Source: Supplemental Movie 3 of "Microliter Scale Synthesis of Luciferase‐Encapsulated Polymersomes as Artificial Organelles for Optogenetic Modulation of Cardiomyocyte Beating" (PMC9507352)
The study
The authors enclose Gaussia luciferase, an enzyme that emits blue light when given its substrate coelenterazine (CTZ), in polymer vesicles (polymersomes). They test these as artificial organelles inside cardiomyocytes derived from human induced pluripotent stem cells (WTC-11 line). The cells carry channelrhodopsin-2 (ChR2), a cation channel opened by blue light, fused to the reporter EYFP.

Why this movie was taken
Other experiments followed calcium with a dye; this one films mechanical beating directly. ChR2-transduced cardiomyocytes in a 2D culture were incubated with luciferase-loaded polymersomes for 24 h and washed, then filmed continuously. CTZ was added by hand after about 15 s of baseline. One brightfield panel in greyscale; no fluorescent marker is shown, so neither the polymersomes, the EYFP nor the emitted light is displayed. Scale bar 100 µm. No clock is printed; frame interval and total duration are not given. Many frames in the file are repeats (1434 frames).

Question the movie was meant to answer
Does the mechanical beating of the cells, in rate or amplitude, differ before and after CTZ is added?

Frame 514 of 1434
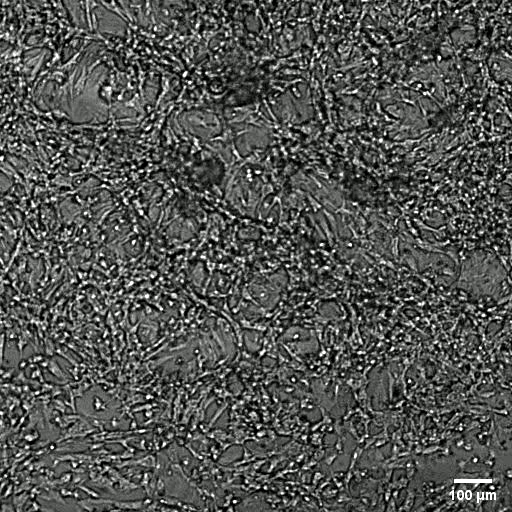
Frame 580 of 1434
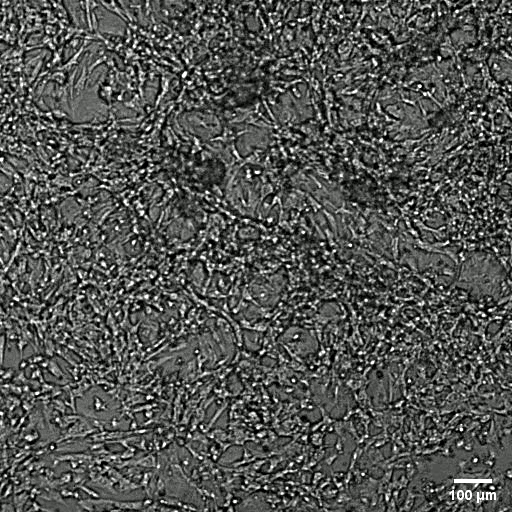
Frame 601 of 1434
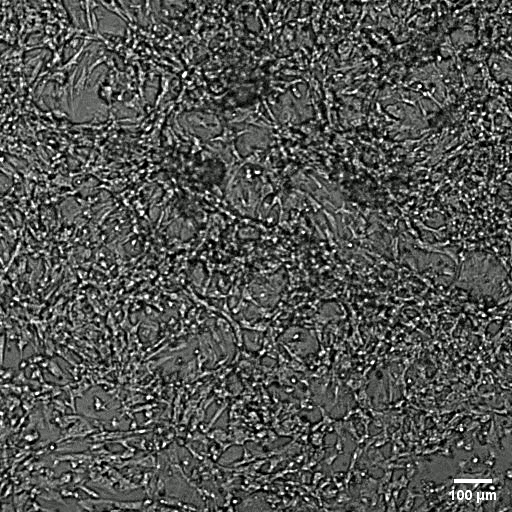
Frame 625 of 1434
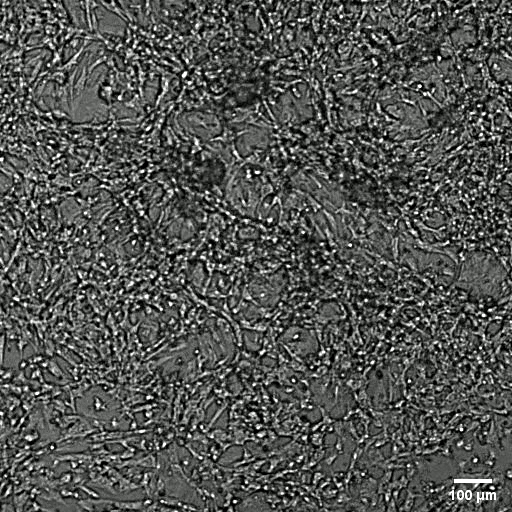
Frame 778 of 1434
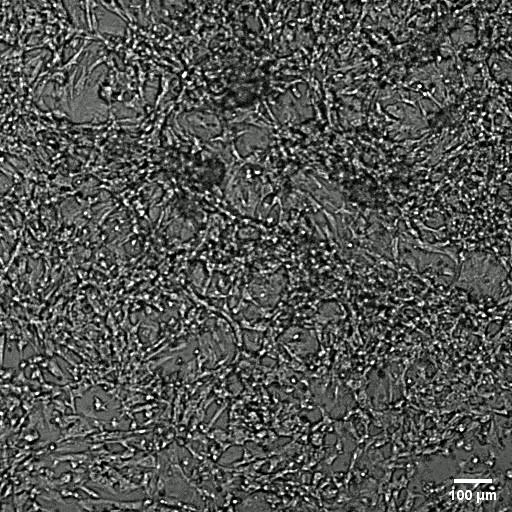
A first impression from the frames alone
The acceleration decays over several seconds, which ChR2 desensitisation alone does not easily explain. Measured intervals lengthen step by step from 22 to about 25, 25, 27, 30 and 31 frames, a recovery of roughly 7 s if playback is real time. Established knowledge: the ChR2 peak-to-plateau decline under steady light normally takes well under a second. It should be over before most of this recovery. Inference: the slow fade more likely follows falling luciferase light, a concentrated CTZ bolus diluting as it mixes, adaptation of pacemaking and calcium-handling currents, or a thermal or flow disturbance relaxing. This makes the notes' desensitisation option less likely as the main cause.

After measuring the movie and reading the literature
Heart-cell speed-up fades within seconds
In the one filmed heart-cell sheet, beating speeds up by about 45% after the light-making substrate is added and falls back over roughly 9 seconds, a fade the paper already plots; its cause is untested.

What is untested comes first: nobody measured luciferase light, channel current and beating in the same well, and there is no mechanical control. The cause of the fade stays open.

The fade itself is real in 1 of 1 mechanical recordings. The sheet beats every 32.3 ± 0.5 encoded frames until liquid crosses the field at frames 502–514, hiding about one beat. Intervals then run 22.2, 25.3, 24.1, 27.5, 29.8, 30.0, 29.9, 31.6, in 9 of 9 sub-regions. Of 27 intervals after the addition, the first 10 are shorter than baseline and the next 17 longer.

Two corrections matter. Fig 4E and the movie agree at 10 of 10 points (r = 0.996) if the file holds about 23.9 frames per second, so the recovery lasts about 9 s, with a time constant near 4.5 s. And the sheet ends 4–5% slower than it started. The paper already plots this decay in Fig 4E; its text says only that acceleration lasted at least 5 s.

The reader is right that a fast ChR2 decline is a poor sole cause: H134R inactivates with a 46 ms half-time in bright light, though more slowly in dim light. Falling light, the reader's first alternative, is weakened, not excluded: in-cell luminescence loses only a quarter to a third by 20 s, and Movie 2 settles within about a second, but at other CTZ doses.

The constant-light test partly exists. In the single LED trace (S20B), my readings put the rate at 1.97, 1.59 and 1.41 times baseline at light-on, 7 s and 29 s. The cells adapt, but less completely than in the movie. Light-independent slowing could supply the rest: wild-type cells slow from 1.73 s to 2.1–2.3 s.

Three results go against this sum. The other S22 control does not slow (about 2.6 to 2.5 s), so slowing is seen in 1 of 2. In 0 of 6 GLuc/PSome calcium traces is the acceleration fastest at once and mostly gone in about 6 s; it builds or holds, then fades over 20–30 s. And the LED rate stays high at 29 s. I therefore give the combined explanation only about 40%, with falling light at 25%.

The finding is confirmed, already plotted in the source paper, and of modest interest.

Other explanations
Falling luciferase light as main cause (about 25%). For: in 1 of 1 luminescence movies, signal falls from 31.7 to 15.9 within 1 s, then stays about 15–17 for 5–6 s; a threshold response could magnify small falls. Against: in-cell light peaks near 3 s and loses about a quarter to a third by 20 s (Fig 3C, eye-read); free PSomes at 25 nM added CTZ lose about 10% in 20 s (Fig S8). Untested: light at the beating dose (100 µL of 1 µM; Movie 2 used 1 mL of 100 µM).
CTZ bolus diluting as it mixes (about 15%). For: manual addition; Movie 2's overshoot; variation between wells would fit variable pipetting. Against: several calcium traces accelerate gradually.
Thermal or flow disturbance (about 12%). For: rate rises with temperature in hiPSC-CMs (PMC10098744, abstract only); wild-type S22B shows two or three beats at up to 1.1x. Against: neither S22 control reaches 1.45x. No mechanical control exists.
Fast ChR2 peak-to-plateau decline alone (about 5%). H134R half-time 46 ms at 1 mW/mm2 (PMC8448166); slower in dim light (PMC3772068), the regime relevant here, where I found no value in seconds.
Other (about 3%).

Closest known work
Nearest: PMC9507352 (opened), the same recording and fade in Fig 4E. Nothing about the fade itself is left as new; only a mechanism is missing, and I do not supply a tested one.
PMC8448166 (opened, passages): H134R currents in rat cardiomyocytes, inactivation half-time 46 ms, recovery in seconds, currents fall with repeated pulses over 30 s. Same channel; bright light, not spontaneous rate.
PMC3772068 (opened, passages): H134R model, inactivation time constant falls as irradiance rises. No seconds-long fade of beating at constant light in the passages read.
PMC10098744 (abstract opening only): beating rate rises with temperature.
PMC3609769 (abstract opening only): luciferase–channelrhodopsin fusions in neurons.
Three searches for rate fading or decline under sustained illumination in cardiomyocytes gave no direct match in titles or openings; this is a limited search.

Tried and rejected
Repeated or spliced frames: none seen among 478 kept frames. Local or focus artefact: 9 of 9 regions agree. Playback at 30 frames/s as real time: rejected, about 24. Return to an unchanged baseline: rejected, 17 of 17 later intervals are longer than the baseline mean. My first version said the controls slow after CTZ; on rechecking, S22A does not, so that statement is withdrawn and the probability lowered. The first motion script printed nothing and saved no signal; rerun as a check. Amplitude not interpreted, because brightness and contrast change at the addition.

